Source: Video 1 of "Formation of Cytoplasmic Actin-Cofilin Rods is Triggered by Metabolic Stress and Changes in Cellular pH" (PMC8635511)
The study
The authors use the amoeba Dictyostelium discoideum to study how actin and the actin-binding protein cofilin are organised in cells under stress, including energy depletion, using live-cell imaging and fixed-cell labelling.

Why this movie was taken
It is part of the first experiments, in which ATP is depleted with sodium azide, a blocker of the mitochondrial respiratory chain. Living cells expressing GFP-cofilin (green, shows where cofilin is) are in HL5 growth medium containing 10 mM sodium azide. It is a single-channel confocal time series, one panel, an overview of many cells. Scale bar 10 µm. No clock is printed. The supplement gives 1 s per frame over 60 min, while the figure legend for the same series says 30 min; many frames in this file are repeats, so real time per frame is unsure. The exact moment of azide addition relative to the first frame is not stated.

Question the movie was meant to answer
Does the distribution of cofilin, or the shape of the cells, change during sodium azide treatment, and if so how, where and how soon?

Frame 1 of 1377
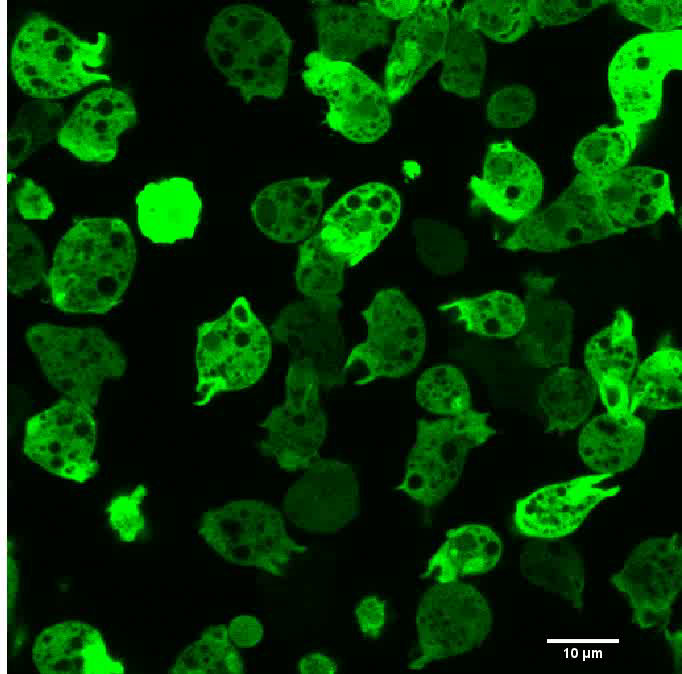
These are growing Dictyostelium amoebae, which crawl and drink medium by continually building and dismantling actin. At the cortex, actin polymerises into pseudopods and into the cup-shaped ruffles of macropinocytosis. Cofilin binds ageing, ADP-rich filaments, severs them and speeds their disassembly, and the freed monomers are recharged with ATP for the next round. Azide blocks mitochondrial respiration, so falling ATP should starve this cycle; the test is whether cofilin then relocates and the cells change shape.

At this point the cells still look like active feeders. Many are polarised, with horn-like or forked extensions, and several carry open cups or a ring-shaped rim around a newly enclosed space, probably macropinocytic. GFP-cofilin fills the cytosol and is enriched in many of these protrusions, as expected where actin turns over fast, although a single frame cannot prove they are moving. The sharp dark holes are vacuoles that exclude the protein, probably endosomes and contractile vacuole bladders; larger, fainter discs in some cells are probably nuclei. Cells differ widely in brightness, mostly through uneven expression, and a few are saturated, hiding internal detail. I see no distinct cofilin rods or clumps, so if azide is already present, it has not visibly reorganised cofilin yet.

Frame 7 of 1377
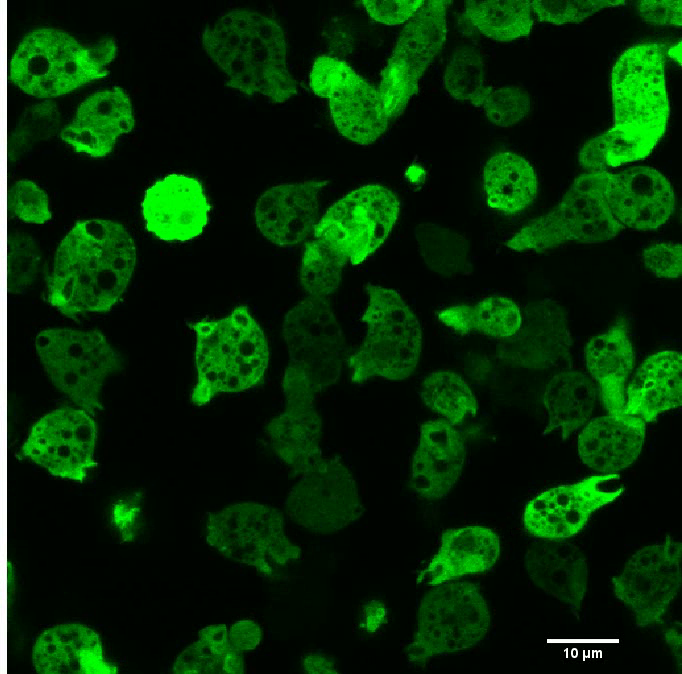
The amoebae are still remodelling their actin, so enough ATP evidently remains to build and take down protrusions. The forked cell at the lower right opens its prongs into a wider cup, and other cells close or pull in theirs: a fork on the cell left of centre becomes a stubby knob, while a small ring-bounded vesicle appears at another of its corners, probably a newly formed macropinosome.

Some cells have lost their fronts. One, beside the elongated pair, drops its cofilin-rich lobes and becomes nearly round, and its neighbour in the pair loses a spiky edge. Most of this happened early in the interval, with slower changes after, but a small focal shift could exaggerate it, since several nuclear discs also left view. Retraction is normal in feeding cells, so these few cases could be ordinary turnover or a first sign of failing protrusion.

GFP-cofilin remains largely cytosolic, with enrichment in the remaining protrusions and no distinct rods or clumps.

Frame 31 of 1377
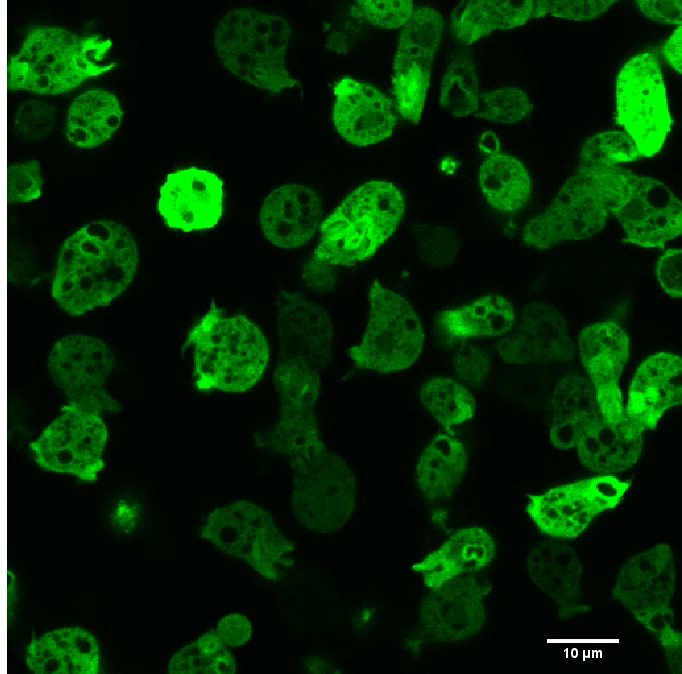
The amoebae are still completing macropinocytosis, which argues against a general failure of protrusion at this stage. The forked cell at the lower right brings its prongs together and seals the cup into a ring-bounded space, which later lies inside a broader cell front. Closure needs coordinated actin growth and membrane fusion, so azide, if present, has not stopped this cell. The cell at the upper left builds a new cofilin-rich fork, and the rounded cell at the upper right pushes out a thin loop, probably a ruffle or cup seen in section.

GFP-cofilin rims a folded internal compartment in a lower-central cell, probably a recent macropinosome whose actin coat is being dismantled. In the bright central cell, a broad enriched patch resolves into curved strands; these look more like stacked ruffles or cup walls than stress-induced rods, though one optical section cannot decide. Some cells do become smoother, including one left of this cell that loses its spike, but rounding is not yet population-wide.

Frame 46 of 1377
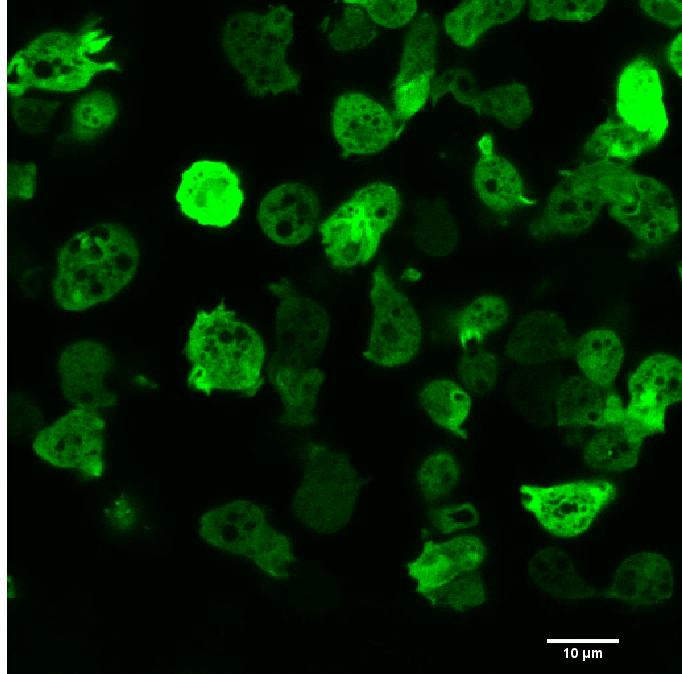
The amoebae are still cycling actin through protrusion, cup formation and retraction, so their ATP still covers this work. At the upper left, the forked cell lengthens its prongs, while the cell carrying a loop narrows it to a small knob and draws out a thin spike from its opposite side. In the lower centre, a new thin-walled, cofilin-rich frame opens, probably a cup in section. The cell left of the elongated pair loses its cofilin-rich cap and rounds up, but such retraction remains local.

Macropinosomes are also being processed. The folded, cofilin-rimmed compartment in the lower-central cell shrinks to a compact bright spot and then fades, which supports coat dismantling, although it may have left the focal plane. In the bright central cell, the strands rearrange around a dark compartment, favouring mobile cup walls over stable rods.

I see no population-wide rounding or cofilin rods yet. Cells missing from the bottom strip probably reflect lost image area, not lysis.

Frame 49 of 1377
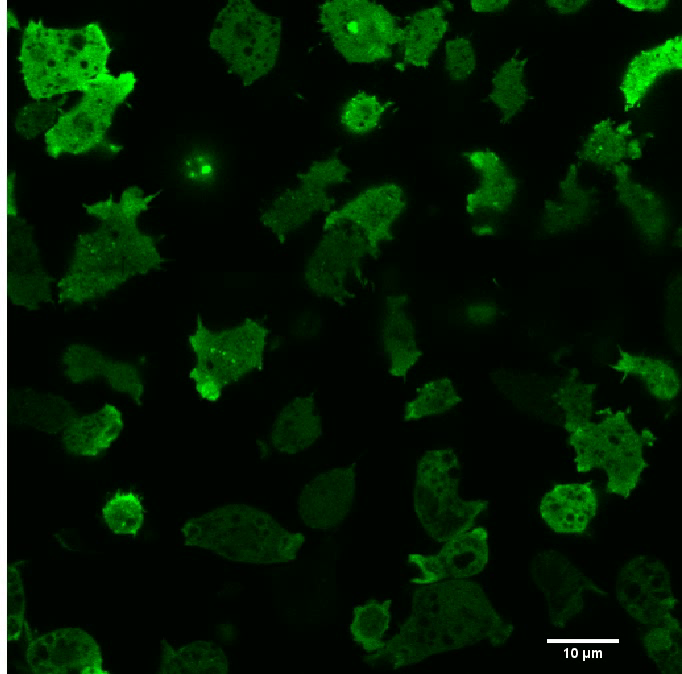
The amoebae have hardly moved in these three frames; the optical section has dropped to their undersides. Most cells sit where they sat at frame 46 and only their outlines differ, so no long stretch of behaviour is missing. Broad, ragged profiles with thin spikes and few vacuoles are what a cut near the ventral surface should show: the thin, spread margin, with filopodia or retraction fibres on the substrate. The saturated round cell left of centre shrinks to a small spotted remnant, as expected for a loosely attached sphere with little of itself near the glass. The unfinished lower strip at frame 46 suggests that recording was briefly interrupted here. Azide may have been added in this pause, which would make the earlier frames an untreated baseline; that is a guess.

GFP-cofilin forms small spots in some cells, notably the angular cell left of centre; these could be ventral actin foci or early clusters, and a single view cannot separate them.

Forked, cofilin-rich protrusions and a ring-bounded compartment persist in the lower centre, and I see no clear rods or population-wide rounding.

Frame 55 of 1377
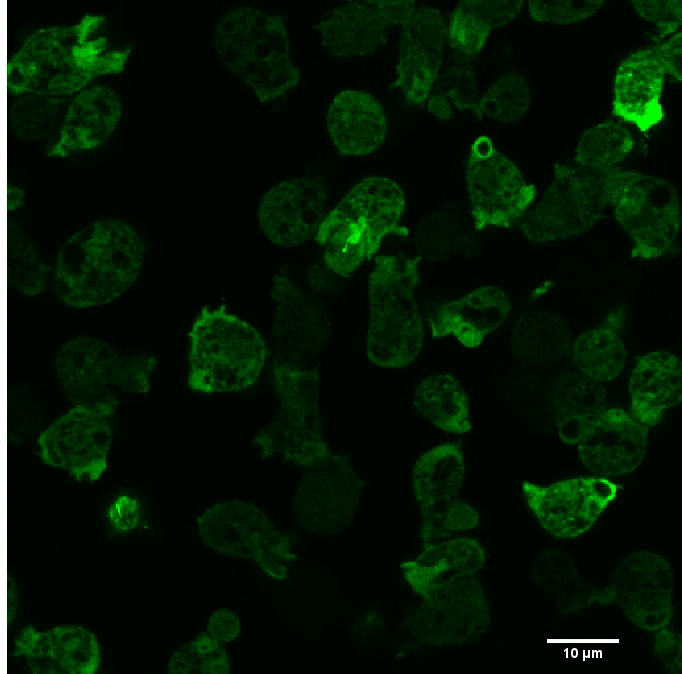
The amoebae still carry macropinocytic cups and ruffled fronts, so ATP supply does not yet seem limiting for actin assembly. The cell with a knob at its upper tip now has a sharp cofilin-rimmed ring there, probably a cup closing, and a ragged, cofilin-rich edge at its opposite end. The bright lower-right cell holds a similar ring. Other apparent turnover is hard to trust, because the section rises away from the ventral surface during the interval. The spiky cap on the angular cell left of centre and the missing fork of a small cell at the right may reflect depth rather than growth and retraction. The return of rounder profiles and vacuoles is likewise no azide response.

The cells all dim together by frame 52, which suggests a recording change rather than loss of cofilin, and the saturated upper-right edge cell now shows a mottled interior behind a cofilin-rich front. The saturated round cell left of centre leaves view, probably because it was loosely attached and floated off.

The small round cell at the lower left shows short, bright cofilin streaks. They could be early rods, but membrane folds near its surface are equally plausible.

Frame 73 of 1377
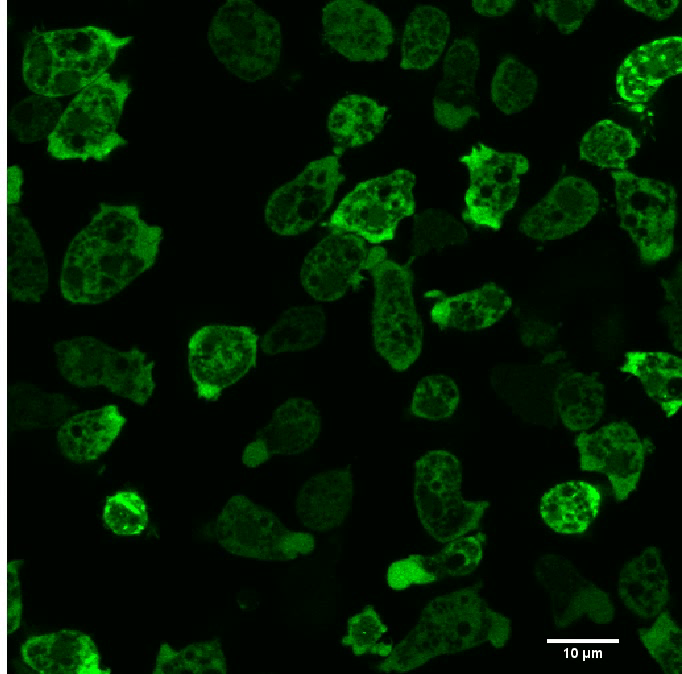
Some amoebae begin to replace thin, forked fronts with smooth, rounded lobes, and one bright cell gathers cofilin into discrete bodies. In the lower centre, a spiky front gives way by frame 67 to a blunt, vacuole-free lobe filled with GFP-cofilin, and several dimmer cells carry similar lobes. The section at frame 73 lies close to that of frame 49, where the same cells bore thin spikes and few such lobes, so depth alone does not explain the change. The lobes are probably blebs or stalled pseudopods.

Other changes cannot be read as retraction, because the section sinks between frames 64 and 73. The bright lower-right cell loses its ring and looks round, but it was already round in the low section at frame 49. The front of the upper-right edge cell and the strands of the bright central cell may likewise have left the plane.

In the upper-right edge cell, one of the brightest expressers, cofilin forms spots from about frame 58 and short bars inside and along the cortex by frame 73. These are the first credible rod candidates, though cytoplasm squeezed between vacuoles could look similar. The small lower-left cell gains beads around its rim and a broad band from frame 67, either a fold or an early cluster. Most cells keep cofilin diffuse.

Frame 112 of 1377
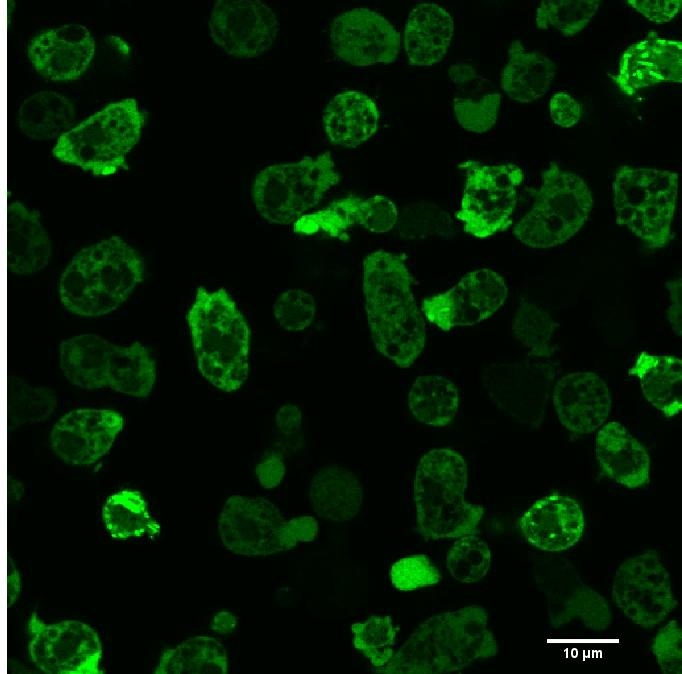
The amoebae are now losing their cycling fronts, and their cytoplasm is sorting into vacuole-packed bodies and smooth, organelle-free lobes. In the lower centre, a bright lobe and its vacuolated body become separate profiles by frame 86 and stay so, while a neighbour keeps a similar lobe almost unchanged. Persistence without turnover makes these less likely to be ordinary pseudopods and favours blebs or stalled fronts, perhaps as ATP falls. The separated profiles may still be joined outside the focal plane, which dips around frames 88 to 94.

More cells round up, including the upper-left cell, which leaves a detached-looking cofilin-rich cap. The dim cell beside the elongated one shrinks to a small round profile, from contraction or lifting off. Others keep ragged fronts, so the response is uneven.

GFP-cofilin bars in the upper-right edge cell persist through the interval and become straighter, lying at several angles by frame 112, which favours rods over folds. Bright spots now appear in the lower-right cell too. The lower-left cell's band remains, with chunky patches near its edge that could be early clusters.

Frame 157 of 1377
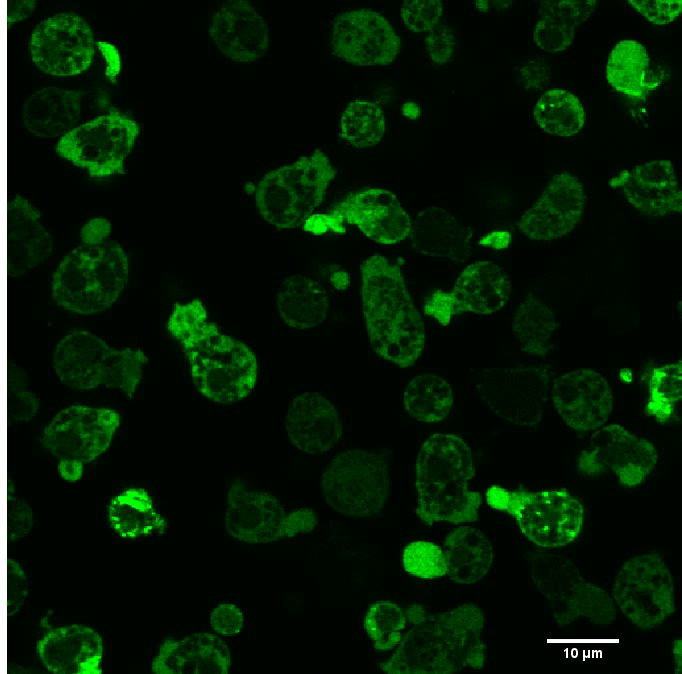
The amoebae are splitting into two compartments: a rounded, vacuole-packed body and a smooth or ragged lobe rich in GFP-cofilin, joined by a narrowing neck. The bright cell left of centre goes from elongated to waisted by frame 135, then pinched by frame 157. Necks also sharpen in the cell beside the central elongated one and in the spotted lower-right cell. The rod-bearing upper-right edge cell pushes out a smooth, cofilin-filled bud within a few frames, by frame 121, and it swells to a large lobe while the bars stay in the body. This speed and smoothness fit a bleb. Several other cells gain round, organelle-free buds that persist. Cortical tension may be squeezing the bodies; such contraction would imply some ATP remains. In the bright cell right of centre, body and lobe slip out of the section around frames 148 to 151 and only the lobe is back by frame 157, so detachment cannot be told from lifting.

Cofilin is now clustering in more cells. Spots multiply in the lower-right cell, and streaks then spots appear in the small round upper-right cell. The edge cell's bars join into a bright network by frame 149, before most of that body leaves view. Many cells still show none.

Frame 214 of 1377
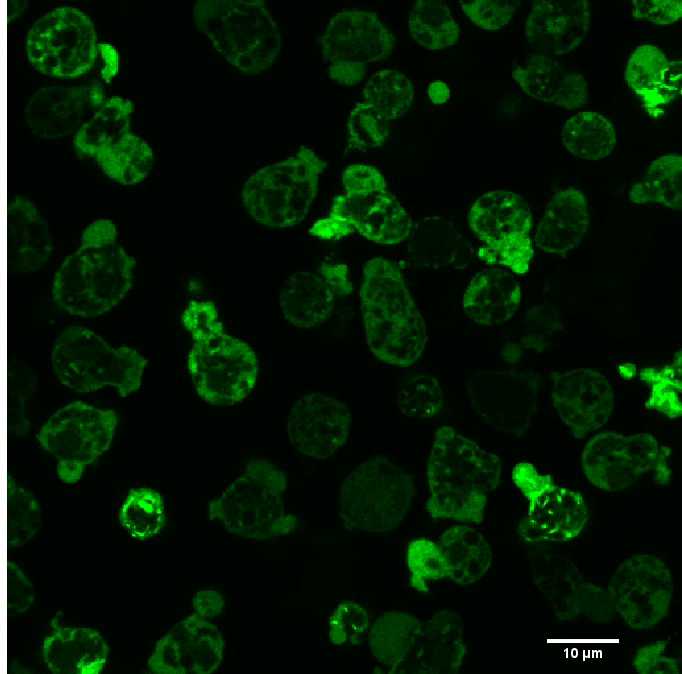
The amoebae are moving cofilin from scattered spots into elongated assemblies, so the rod formation first seen in the upper-right edge cell is spreading. In the lower-right cell, the spots lengthen from about frame 185, and by frame 214 several short bars lie at different angles in the body, while its lobe stays smooth. The upper-right edge cell again shows its network of bright, bent strands from frame 195, and a small round cell right of centre gains several spots. Azide is known to induce cytoplasmic cofilin rods in Dictyostelium [PMC5225641], and in other ATP-depleted cells cofilin saturates ADP-actin filaments that bundle into rods, so a similar shift is plausible here, although GFP-cofilin alone cannot show actin. Most cells still lack them.

Round buds also appear, on the upper-left angular cell from frame 167 and the bright central cell by frame 185, and persist, favouring blebs. The bright lower-centre lobe looks crescent-shaped from about frame 185, but the section shifts then, so a hollow within it may only have come into view.

The cell body that was out of view at frame 157 reappears joined to its lobe, so it had only left focus.

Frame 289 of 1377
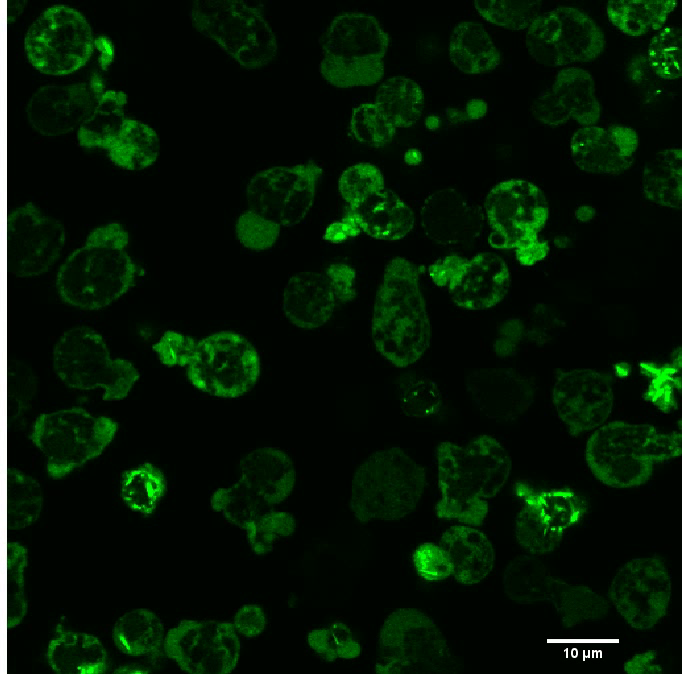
The amoebae are now packing cofilin into straight, rod-like bundles, in lobes as well as bodies. In the lower-right cell, short bars become thicker and longer from about frame 264, while the smooth lobe shrinks and dims, possibly because rods draw in its soluble cofilin, although a focal shift contributes. The upper-right edge cell's bent network gives way to separate short bars by frame 251, its large smooth bud gains a few bars of its own, and the bright right-edge cell resolves into a star of bars. In the lower centre, the bright lobe shows internal streaks by frame 277; its outline alternates between round and crescent as the section shifts, so its shape change is not secure. Many dimmer cells still lack rods.

Blebbing continues: the bud on the upper-central cell swells into a broad cap, and its lower-left neighbour inflates a new smooth bud from frame 239. Pressure-driven expansion could fill these without new actin assembly.

The bright cell right of centre holds a cofilin-rimmed ring from about frame 239 onward. If it is a macropinosome, its persistence suggests stalled coat removal, but it could be a membrane fold.

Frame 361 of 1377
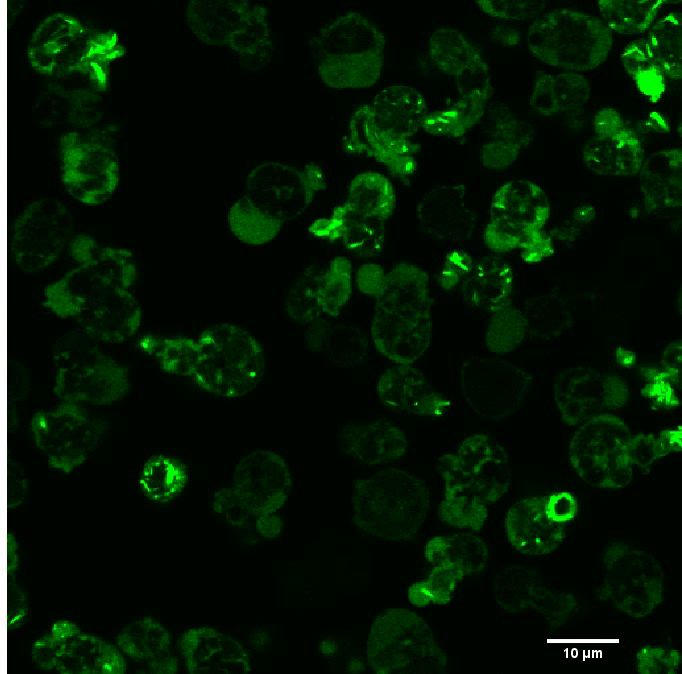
The amoebae are extending rod formation to more cells, with GFP-cofilin concentrating into bars while cytosolic signal remains around them. In the upper-left cell, the cap becomes crossed bars by frame 301 and a branching cluster by frame 361, and its body gains bars late. In the cell right of the central elongated one, rods appear first in the lobe, then by about frame 325 in the body. A small round cell near the bottom left holds a long straight rod through frame 349. Its loss from view at frame 361 coincides with a focal shift, so it need not have dissolved.

The lower-right cell shows a thick ring by frame 301, with bars beside it. A tangle of bars replaces the ring around frames 334 to 343 and the ring is back by frame 349, so both are probably sections through one assembly, perhaps rods wrapped around a vacuole.

Most smooth buds remain evenly filled and rod-free, and the right-hand cell inflates one from about frame 325. This fits blebs that at first contain cytosolic cofilin but little filamentous actin, as bundling would need filaments as well as cofilin.

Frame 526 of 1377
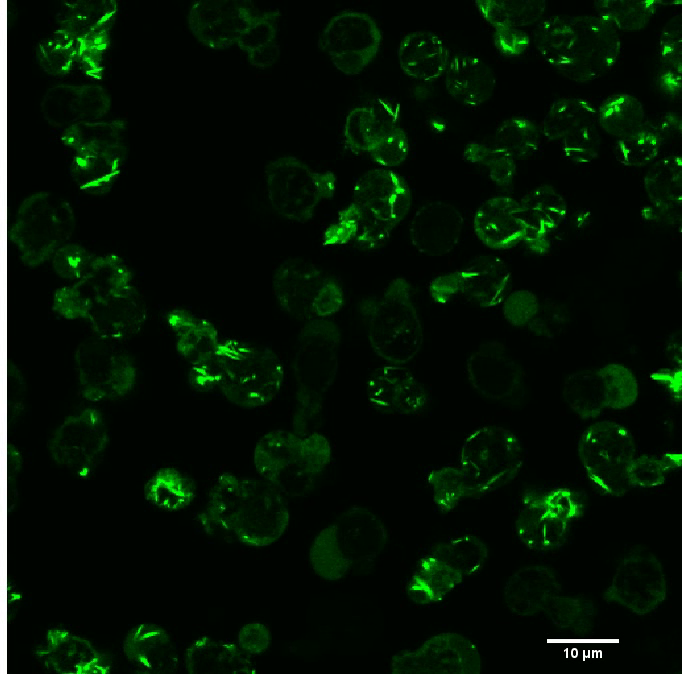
The amoebae are now consolidating cofilin into rods across most of the brighter cells, and the rods are becoming straighter and more separate. In the cell right of the central elongated one, short patches give way to long bars along the cortex by about frame 443. Its larger neighbour above shows a long curved strand from frame 389, then several shorter bars. Parallel bars appear in an upper-right cell by frame 443. Such straightening suggests that filaments bundle side by side into stiffer assemblies, possibly aligned by the confining membrane. The cytosol looks darker between rods, consistent with recruitment of soluble cofilin, although bleaching could contribute.

More smooth buds form rods too, including one on a left-hand cell by about frame 416, so a bud that starts without rods can acquire them. Actin may enter or assemble there after it inflates.

The lower-right ring keeps alternating with a knot of radiating bars as the section shifts, which favours rods bent around a vacuole over a passing change. Dim cells mostly lack rods, perhaps from low expression or slower depletion.

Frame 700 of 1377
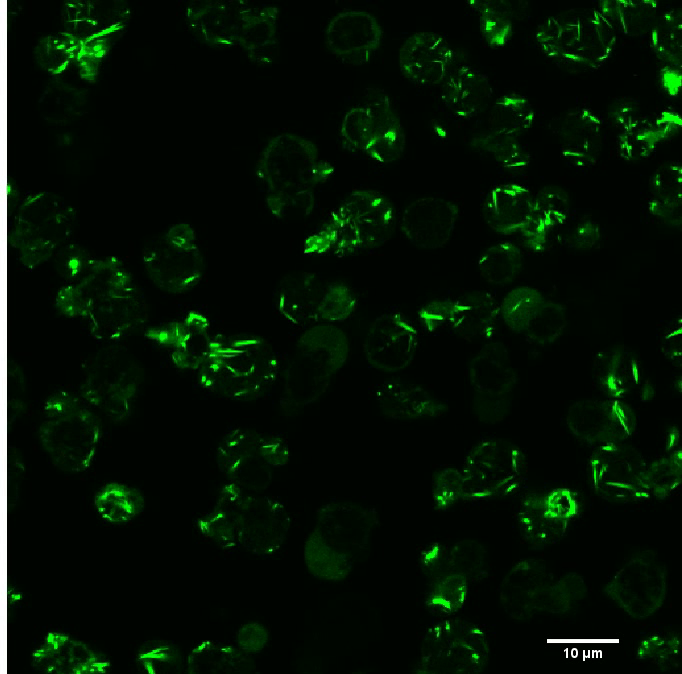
The amoebae that lagged are now converting too, so rod formation spreads by cells crossing a threshold at different times. The two-lobed cell in the lower centre, with only specks at frame 526, gains a cortical bar by about frame 556 and rods in its bud by 613, while its cytosolic GFP-cofilin dims. Recruitment into bundles probably contributes, but so does bleaching, since the rod-free round cell at the bottom edge also loses about a sixth of its signal. Two cells near the centre form cortical rods by about frames 613 to 642, and the smooth lobe at the right holds a rod by 613. The smooth lobe in the lower centre still holds none although its cofilin is abundant, so cofilin alone does not trigger rods; that cell may lack suitable filaments or simply deplete ATP more slowly.

In earlier responders, rods now mainly persist: the waisted cell keeps a parallel array across its neck and body, which suggests stable bundles rather than rapid turnover. The lower-right ring also persists. Bodies and buds remain rounded, with no return of feeding cups. The rod-bearing upper-left cell fades after frame 584, through lifting, drift or lysis.

